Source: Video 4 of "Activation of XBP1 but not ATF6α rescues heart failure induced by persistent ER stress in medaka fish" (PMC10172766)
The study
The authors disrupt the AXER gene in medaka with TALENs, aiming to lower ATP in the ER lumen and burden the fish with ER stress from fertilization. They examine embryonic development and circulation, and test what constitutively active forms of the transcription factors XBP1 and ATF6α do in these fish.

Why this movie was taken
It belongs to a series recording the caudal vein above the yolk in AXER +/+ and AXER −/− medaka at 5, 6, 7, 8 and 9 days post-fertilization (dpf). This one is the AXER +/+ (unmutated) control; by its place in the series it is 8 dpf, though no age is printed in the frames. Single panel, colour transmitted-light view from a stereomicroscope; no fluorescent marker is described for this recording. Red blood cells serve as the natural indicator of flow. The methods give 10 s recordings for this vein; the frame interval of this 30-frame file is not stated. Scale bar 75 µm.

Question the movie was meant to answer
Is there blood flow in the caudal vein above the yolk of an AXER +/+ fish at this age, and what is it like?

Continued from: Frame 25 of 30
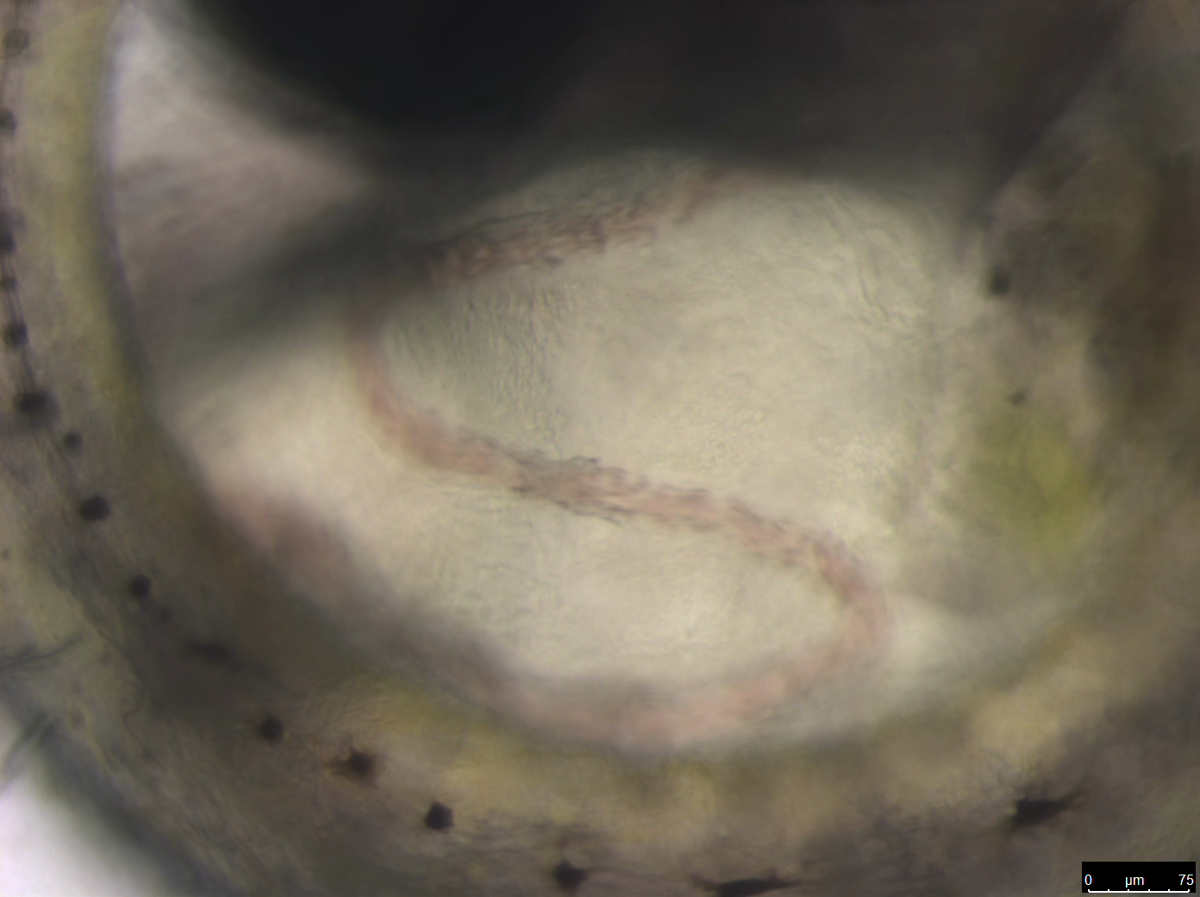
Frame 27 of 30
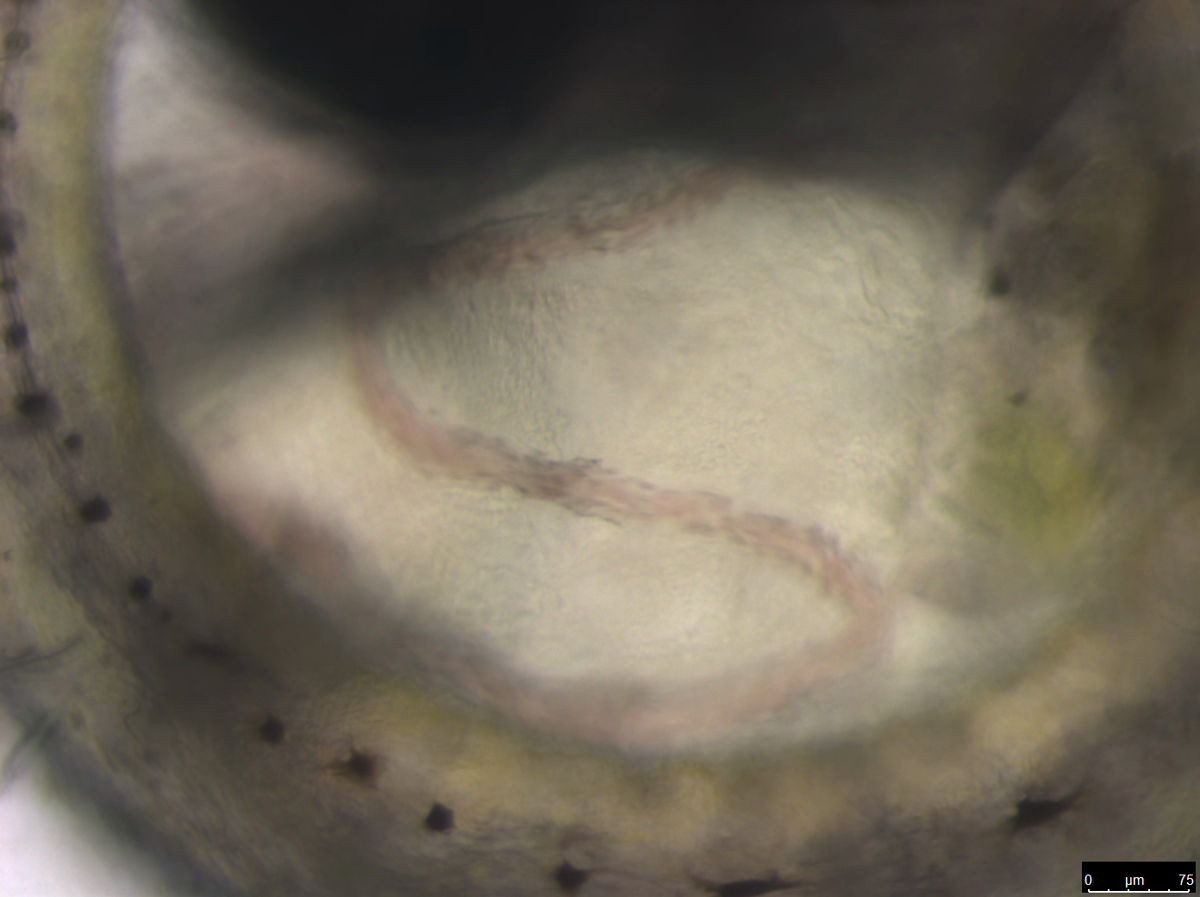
Red cells take a short step and then a long one, about 39 and then 52 µm, as the probable heart passes through its dim, blood-filled phase and starts to brighten. The short and long steps fall at the same points of this rhythm as earlier ones did, which is what a damped venous pulse would look like: cell speed varies by a few micrometres per interval while the column keeps its width.

In the first step cells gather into short, dark clusters just before and beyond the dark patch. In the second, a dark cluster just before the patch is swept into it. The middle stretch beyond becomes paler, and cells approaching the far bend lie in lengthwise files with paler lanes between them, probably plasma or thinly overlapped cells. The stretch nearest the head remains well filled. The paler column is thus local and reflects loading, not a narrowing along much of the vein.

The patch's fringes stay put, supporting their being wall-associated, and cells do not pile up beside them.

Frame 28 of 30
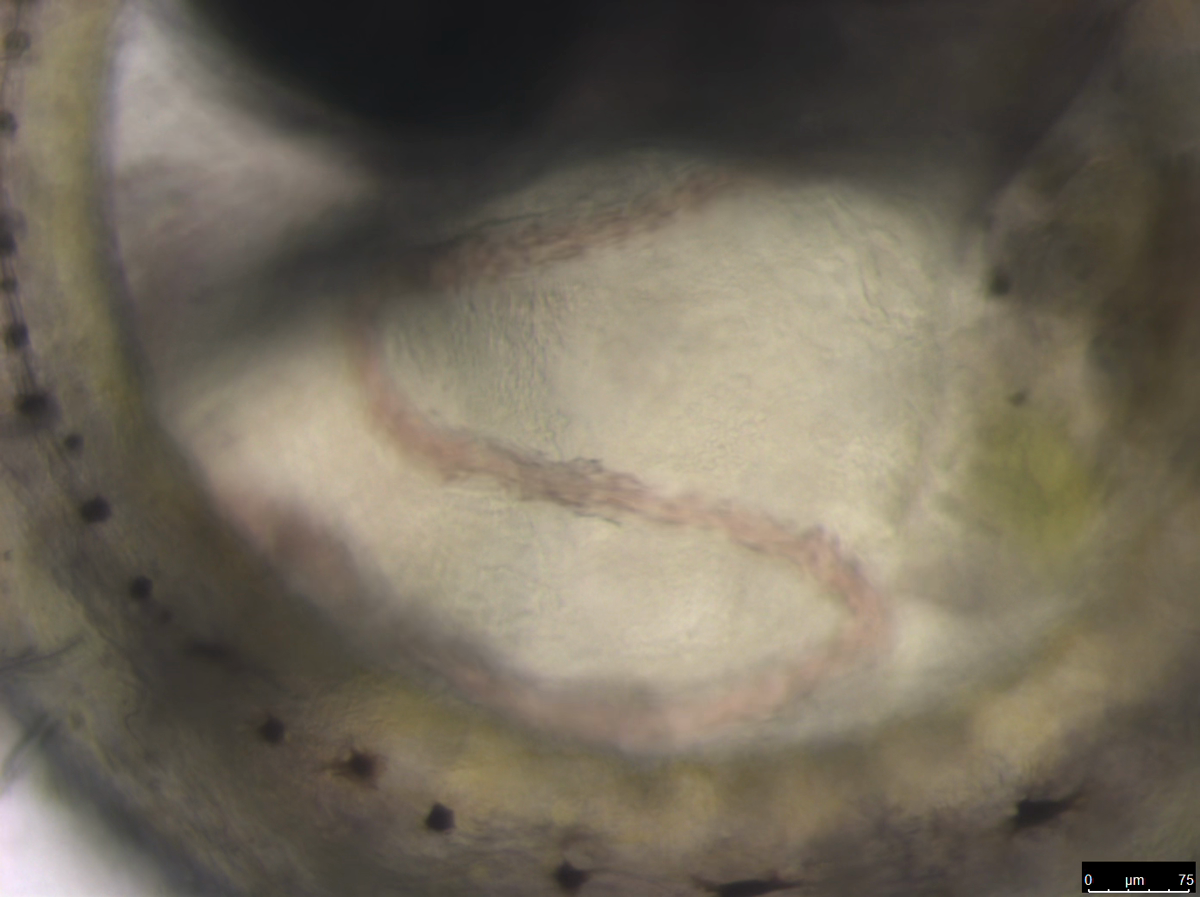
Red cells are still being carried toward the far bend, about 47 µm in this interval, and the dark cluster that lay within the patch has been swept out beyond it. Past that cluster the middle stretch is sparse and streaked, while short, dark outlines return on the outer side of the approach to the far bend. The bend beside the head keeps a similar load and width, with only a ragged notch along one edge of the column just before the patch.

In the stretch nearest the head, a dark cluster has also been carried from its place, leaving looser files aligned with the vessel, so those cells were not stuck. Loading that rises in one stretch and falls in the next, without a change in column width, again favours uneven red-cell packing over a vein-wide fall in calibre.

The patch's interior has lost its darkest clumps and become streaked, while its jagged fringes stay fixed, as expected if blood passes a stationary structure. The probable heart brightens again here, in step with its earlier rhythm.

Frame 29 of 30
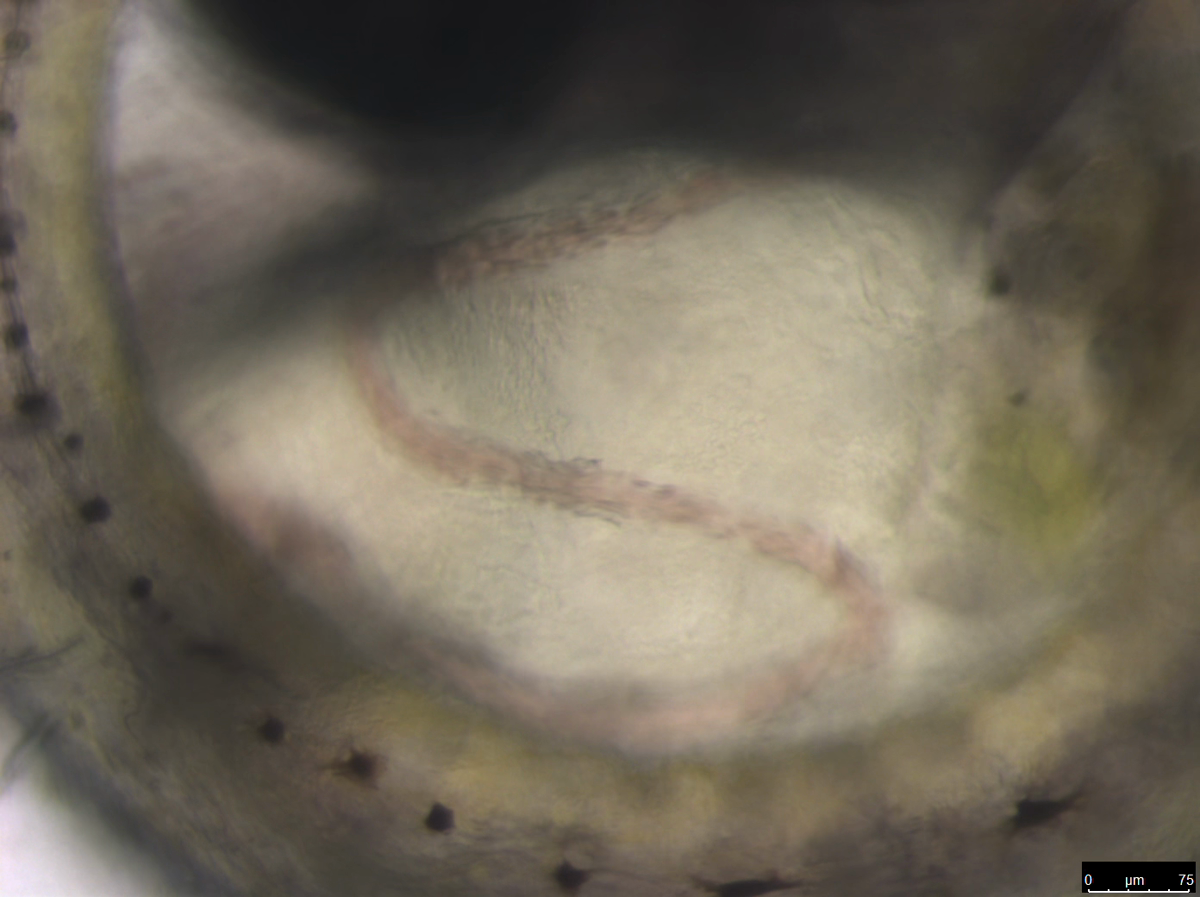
Red cells keep moving toward the far bend, about 43 µm in this interval, and the segment just before the dark patch refills, its column becoming broader and smoother. The stretch nearest the head stays filled with short, aligned outlines. The ragged notch was therefore brief, as expected when a few cell-poor lanes pass.

Beyond the patch, the sparse, streaked column gives way to a denser group, evidently including the cells swept out of the patch one frame ago. A paler gap follows before the far bend, where a dark cluster now lies at the entry. Two or three sharp, dark outlines lie along the edge of the denser group. They were not in those positions one frame ago, so they are probably red cells travelling near the wall, where slower flow would blur them less than cells at the centre. Depth could also explain their sharpness.

The patch's fringes stay fixed, with no pile-up beside them.

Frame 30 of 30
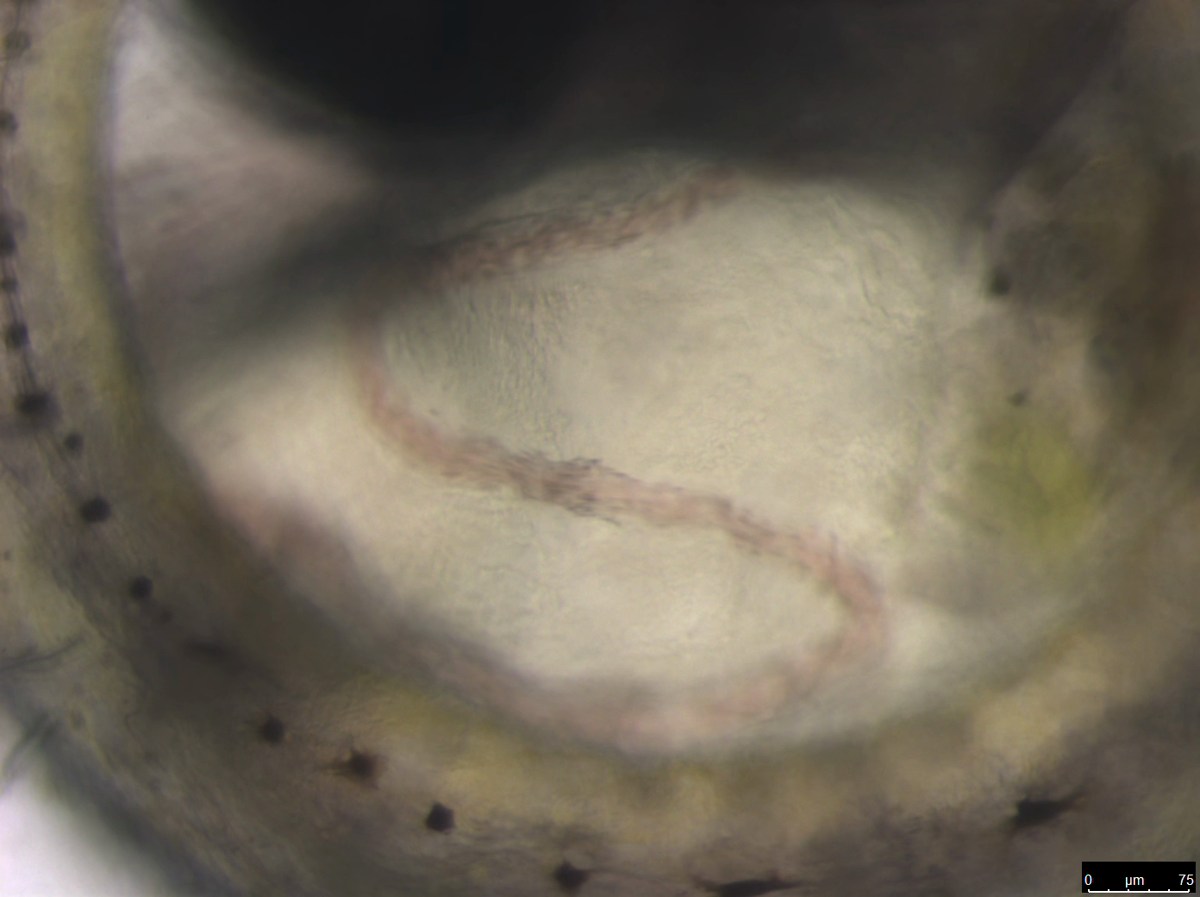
Red cells are still streaming toward the far bend as the recording ends, about 42 µm in this interval. The dense group beyond the dark patch moves onto the approach and fills the pale gap with lengthwise files, and the dark cluster at the bend is carried on round it. The two or three sharp outlines near the wall have left their places, so they were not cells adhering to it. The stretch nearest the head is paler again. The patch's fringes remain fixed.

Across the recording, this unmutated fish shows sustained, one-way perfusion of an open vein, with no visible arrest or lasting pooling. Blood runs from the stretch beside the head, past the patch and the far bend, then along the yolk margin, at about 45 µm per interval. Cells at the centre advance about 49 µm and those near the wall about 28 µm, as in laminar flow. The stream quickens and slows by under a tenth in step with the probable heart, every 4.2 frames. That supplies the reference for judging the mutant. Speed per second and true heart rate need the frame interval, and nothing here reports ER stress directly.

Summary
Blood runs steadily one way through a winding vein over the yolk, which in medaka returns blood toward the heart and gives it a thin surface for gas exchange. Red cells, coloured by haemoglobin, trace the flow in a continuous column roughly 30 µm wide. At each step the pattern slides about 45 µm (38 to 52), from the stretch beside the head, round the near bend and along the middle stretch to the far bend, then on along the blurred yolk margin. A fainter vessel also delivers blood to the far bend. Dense and sparse groups of cells travel with the stream: one passes from the middle stretch (frame 15) to the approach (frame 17) and into the far bend (frame 18). The column's width changes little, so loading varies more than calibre. Beside the head, a blurred reddish area, probably the heart, brightens every 4.2 frames, and the stream's speed rises and falls by about 8% with the same rhythm. If the file spans the stated 10 s, the stream moves at roughly 130 µm per second; the real interval is unknown.

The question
Yes, blood flows in this vein of the unmutated fish, at every step from frames 1–2 to 29–30. The flow is sustained, one-way, well stocked with red cells, faster at the centre than near the wall, unevenly loaded and weakly pulsatile, without visible arrest or lasting pooling. What stays open is speed per second and heart rate: at three frames per second the rhythm would be about 43 beats per minute, against about 175 in medaka near hatching at 28 °C [PMC7005164], so it may be a faster beat folded by sampling, or the frames may be closer together. One fish gives a reference, not a range. In the last mutant recording of the series the red-cell pattern stays in place, so arrest would look quite different from this.

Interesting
1. Red-cell density varies along the vein and the groups travel with the flow. Streams of different haematocrit may be joining upstream. I am confident of the variation, not its cause. High-speed imaging with labelled red cells and endothelium, following the vessels upstream, would test this.

2. A jagged, dark structure stays fixed on the middle stretch while blood passes (all frames). It could be a melanophore or another cell attached to the vein; in fish, pigment cells often settle along vessels. I am fairly sure it is stationary, unsure what it is. Focal stacks with pigment-cell and endothelial reporters, or a pigment-deficient strain, would test this.

3. A diffuse shadow over the body wall jumps between frames 5 and 7 and drifts toward the yolk margin between frames 20 and 24, while nearby melanophores barely move. It might be an out-of-focus moving part such as a fin, or something outside the embryo. My confidence in any biological origin is low. Faster recording at several depths would help.

